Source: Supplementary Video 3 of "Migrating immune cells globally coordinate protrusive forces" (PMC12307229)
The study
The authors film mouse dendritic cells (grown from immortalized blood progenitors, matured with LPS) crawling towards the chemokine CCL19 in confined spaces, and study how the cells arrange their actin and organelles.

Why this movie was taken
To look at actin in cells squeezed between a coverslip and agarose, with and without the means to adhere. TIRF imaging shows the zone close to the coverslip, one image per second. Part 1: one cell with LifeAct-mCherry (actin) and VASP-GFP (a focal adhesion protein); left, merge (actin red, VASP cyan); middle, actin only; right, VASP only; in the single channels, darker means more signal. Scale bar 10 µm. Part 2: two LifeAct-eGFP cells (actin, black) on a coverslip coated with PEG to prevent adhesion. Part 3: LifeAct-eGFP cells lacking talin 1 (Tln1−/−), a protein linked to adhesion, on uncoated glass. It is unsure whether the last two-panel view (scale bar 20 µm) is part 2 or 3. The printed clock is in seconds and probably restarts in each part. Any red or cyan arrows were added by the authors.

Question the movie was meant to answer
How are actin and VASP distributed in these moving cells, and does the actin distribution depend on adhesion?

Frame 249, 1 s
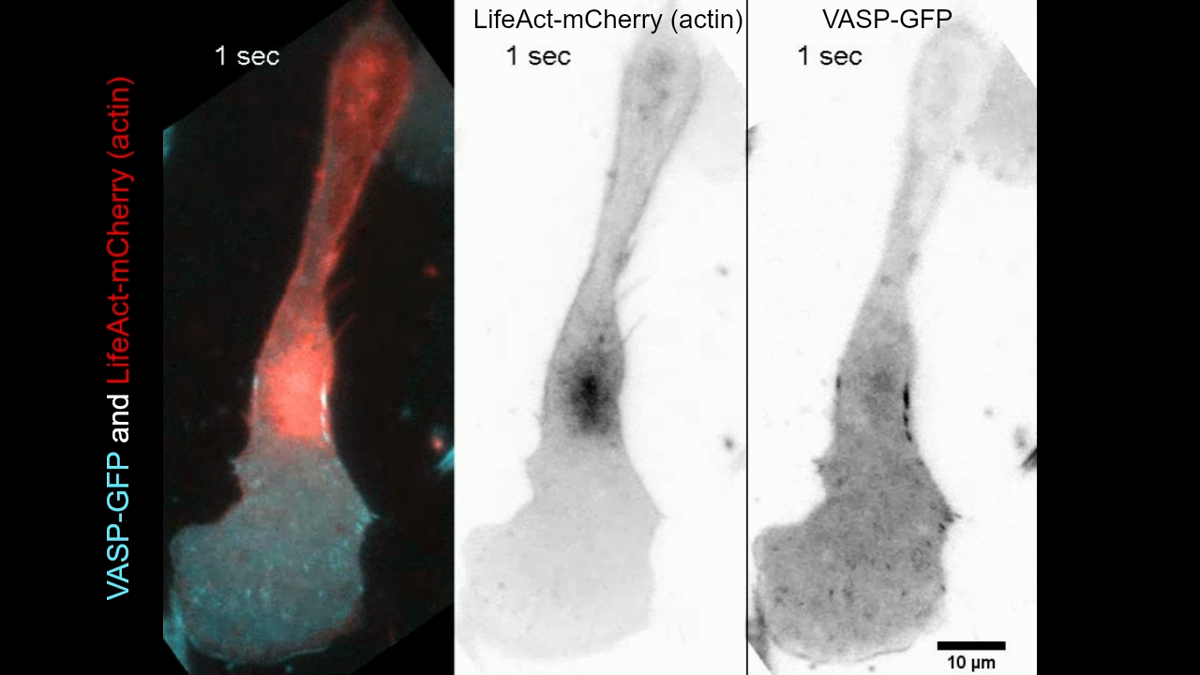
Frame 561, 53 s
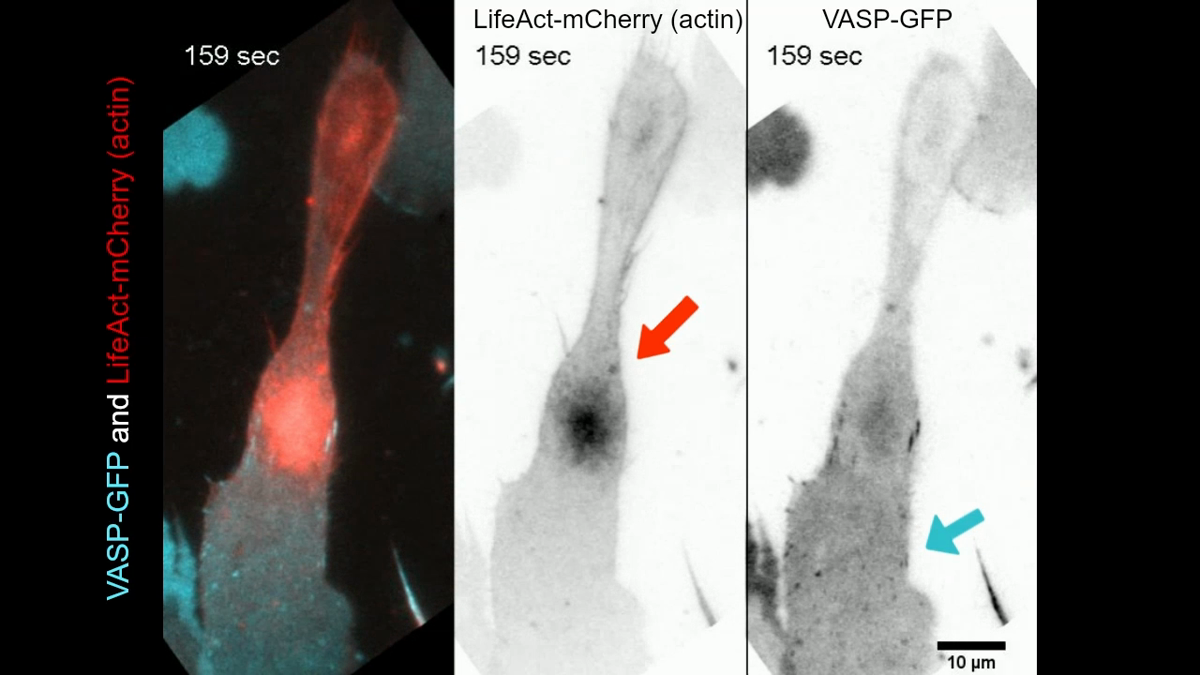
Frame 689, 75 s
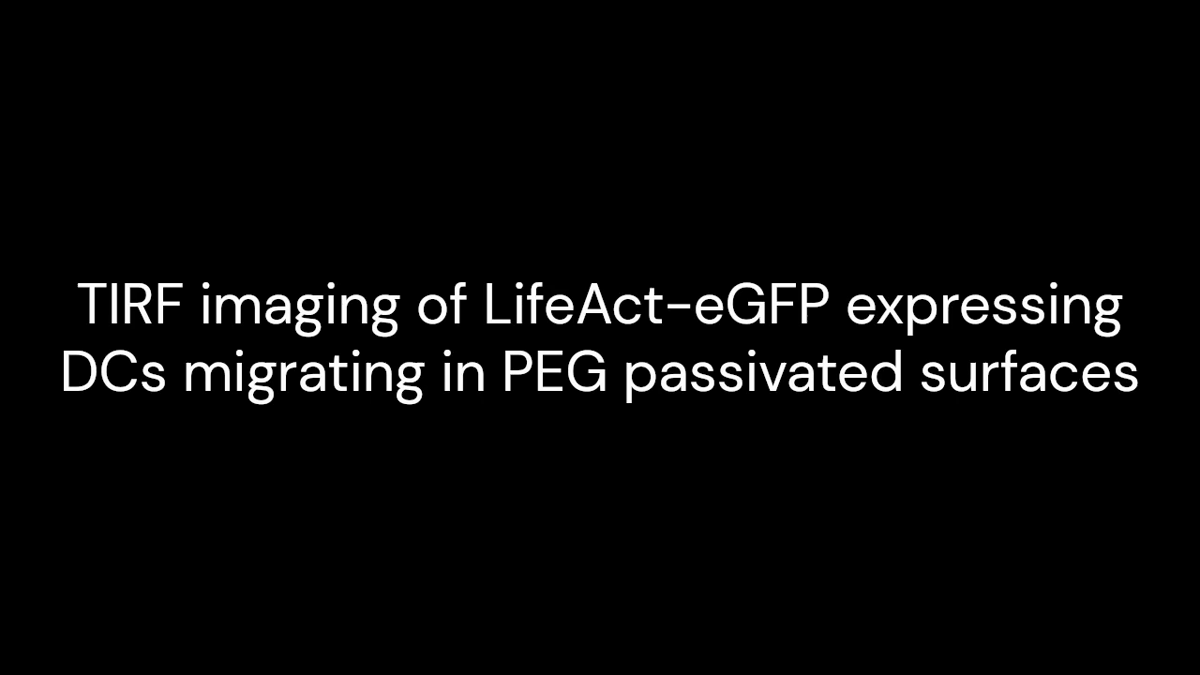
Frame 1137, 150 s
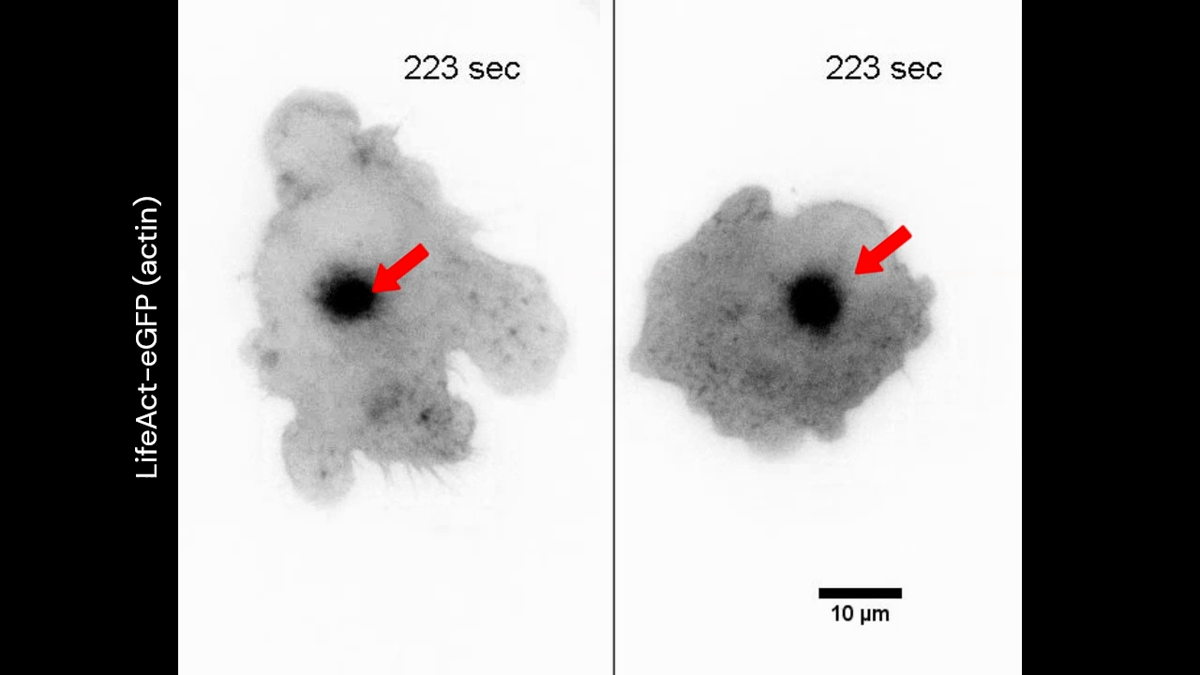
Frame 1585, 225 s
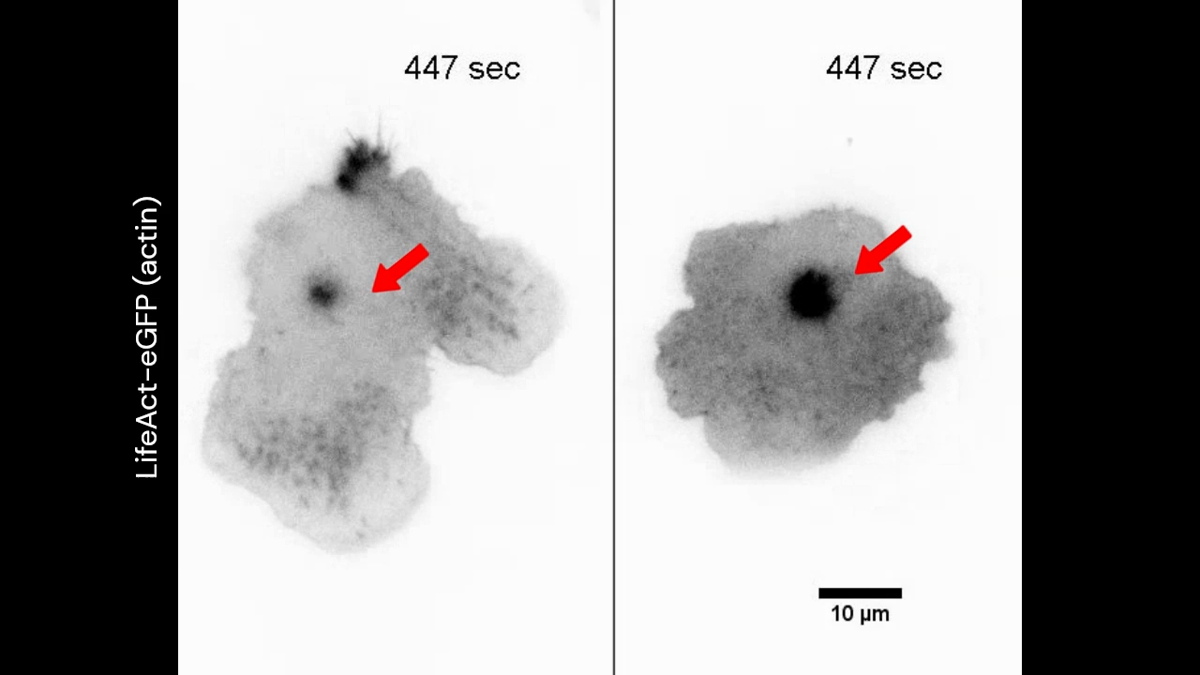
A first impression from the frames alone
A central actin pool travels with the cell while the VASP streaks beside it stay on the glass. Seen: the densest LifeAct is a compact pool behind the front. It moves with the cell, while flanking VASP streaks stay almost fixed, fade at the rear and are replaced further forward. Known: dense actin in crawling cells is usually expected at the front edge, the rear or adhesions, and this pool matches none of these. Inference: it may be a continually rebuilt actin structure that pushes against the agarose to hold space open for the cell body. Force was not measured here.

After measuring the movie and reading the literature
Travelling actin pool, left-behind grips: mostly already published
In the one squeezed immune cell filmed with both labels, a dense blob of actin travels with the cell and changes its fine texture within about 14 seconds, while adhesion-like VASP streaks at the sides stay almost fixed to the glass; the blob and its pushing role are already the main finding of the source paper.

A dendritic cell squeezed under agarose must lift the gel to let its body through. The first reader saw that the densest actin sits in a compact pool behind the front sheet, and that it travels while VASP streaks beside it stay put. Both hold in 1 of 1 cell; no other opened movie has VASP.

What this movie cannot test comes first: force, true turnover, and a membrane or volume marker.

The view jumps at 61-68 s, so I registered it on fixed debris. The pool moves 16.5 um in 157 s. Right-flank streaks shift 2-4 px while the pool covers 15-21 px, and the brightest is succeeded by ones further forward. The left edge shows flat streaks too, but tracking there jumps among them.

The reader inferred a rebuilt, pushing structure. Pool texture loses most similarity within 14 s in 3 of 3 cells measured, while flank streaks, neck VASP and debris persist. That fits rebuilding but is not FRAP. It lacks a LifeAct control outside the pool, VASP texture in the pool also falls (to 0.34 after the jump), and some similarity remains at 56 s. LifeAct in the pool is 4.2 times the sheet and VASP 1.06 times, so thickness alone is unlikely, though VASP is no true volume marker.

Pushing is measured in the paper: beads in agarose rise more over the pool than over cytoplasm, also without a nucleus (Fig. 2). They rise as much over the nucleus, so the pool is not the only support. By eye, pools appear in wild-type cells of three other movies and not in the Dock8-/- panel, where the authors report smaller deformations. In one soft-agarose panel the pool lies behind the nucleus.

The pool and its path-dilating role are the paper's headline, and this movie was shown to argue that adhesions are not needed. The finding is correct but already published by the same authors. Zebrafish neutrophils show a related separation of pushing and traction.

Two residues remain. Diffuse VASP is not depleted at the pool, contrary to 'absent' in the text; bleed-through or thickness could add to this. And streaks peak beside the pool on one of two edges, with cell narrowing untested. With one cell this is only a lead. Paxillin or vinculin with a volume marker, in several cells with and without DOCK8, would test it.

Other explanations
1. Thickness or closer contact only (5%). For: VASP has a local bump at the pool (about 132 against 98-102 just ahead). Against: LifeAct contrast is much larger; GFP-actin and phalloidin show the pool. VASP is not a true volume marker, so this is not fully excluded.
2. Adhesive or podosome-like structure (3%). For: diffuse VASP is not depleted at the pool. Against: pool persists on PEG and in Tln1-/- cells (paper); the VASP streaks are at the flanks.
3. Passive persistent actin mass carried by the cell (4%). For: residual similarity of 0.26-0.33 at 56 s; noise and compression can lower r. Against: most texture is lost by 14 s, while streaks, neck VASP and debris persist.
4. Apparent motion from drift or the view jump: excluded by debris registration.
For the VASP bump: mCherry bleed-through is possible (texture r 0.33 against 0.18 time-shuffled); the VASP peak about 1 um behind the actin peak argues weakly against bleed-through alone.

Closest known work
Nearest: PMC12307229 (source, opened): the same structure, movie and pushing interpretation. Left as new: only the near-fixed streaks against the moving pool and the texture lifetime, in 1 and 3 cells.
PMC12889812 (opened in part, 2026 preprint): Cdc42/WASP central actin in zebrafish neutrophils makes expansile force; integrin alphaE traction is generated independently. Same separation of pushing and gripping; another cell and substrate.
PMC4796365 (opened in part): Arp2/3 actin around the DC nucleus in constrictions, also in PEG-coated channels; position differs.
PMC9581539 (opened in part): Evl/VASP loss slows DCs under agarose; no VASP streaks beside an actin pool in the passages read.
PMC6639384 (abstract only): VASP dynamics in focal adhesions of other cells.

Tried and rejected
The first debris tracker latched onto the wrong debris (-97 px) and a second spot failed; replaced by a blob template giving -78 px. Frame 372, inside the jump, was excluded. 'VASP absent at the pool' was not upheld for diffuse signal. Streak peak at the pool failed on the left edge. A search for adhesions flanking the confined leukocyte body found nothing close. The 2024 companion preprint in a reference list was not found by search. Not run: LifeAct texture control outside the pool; streak strength against local cell width.

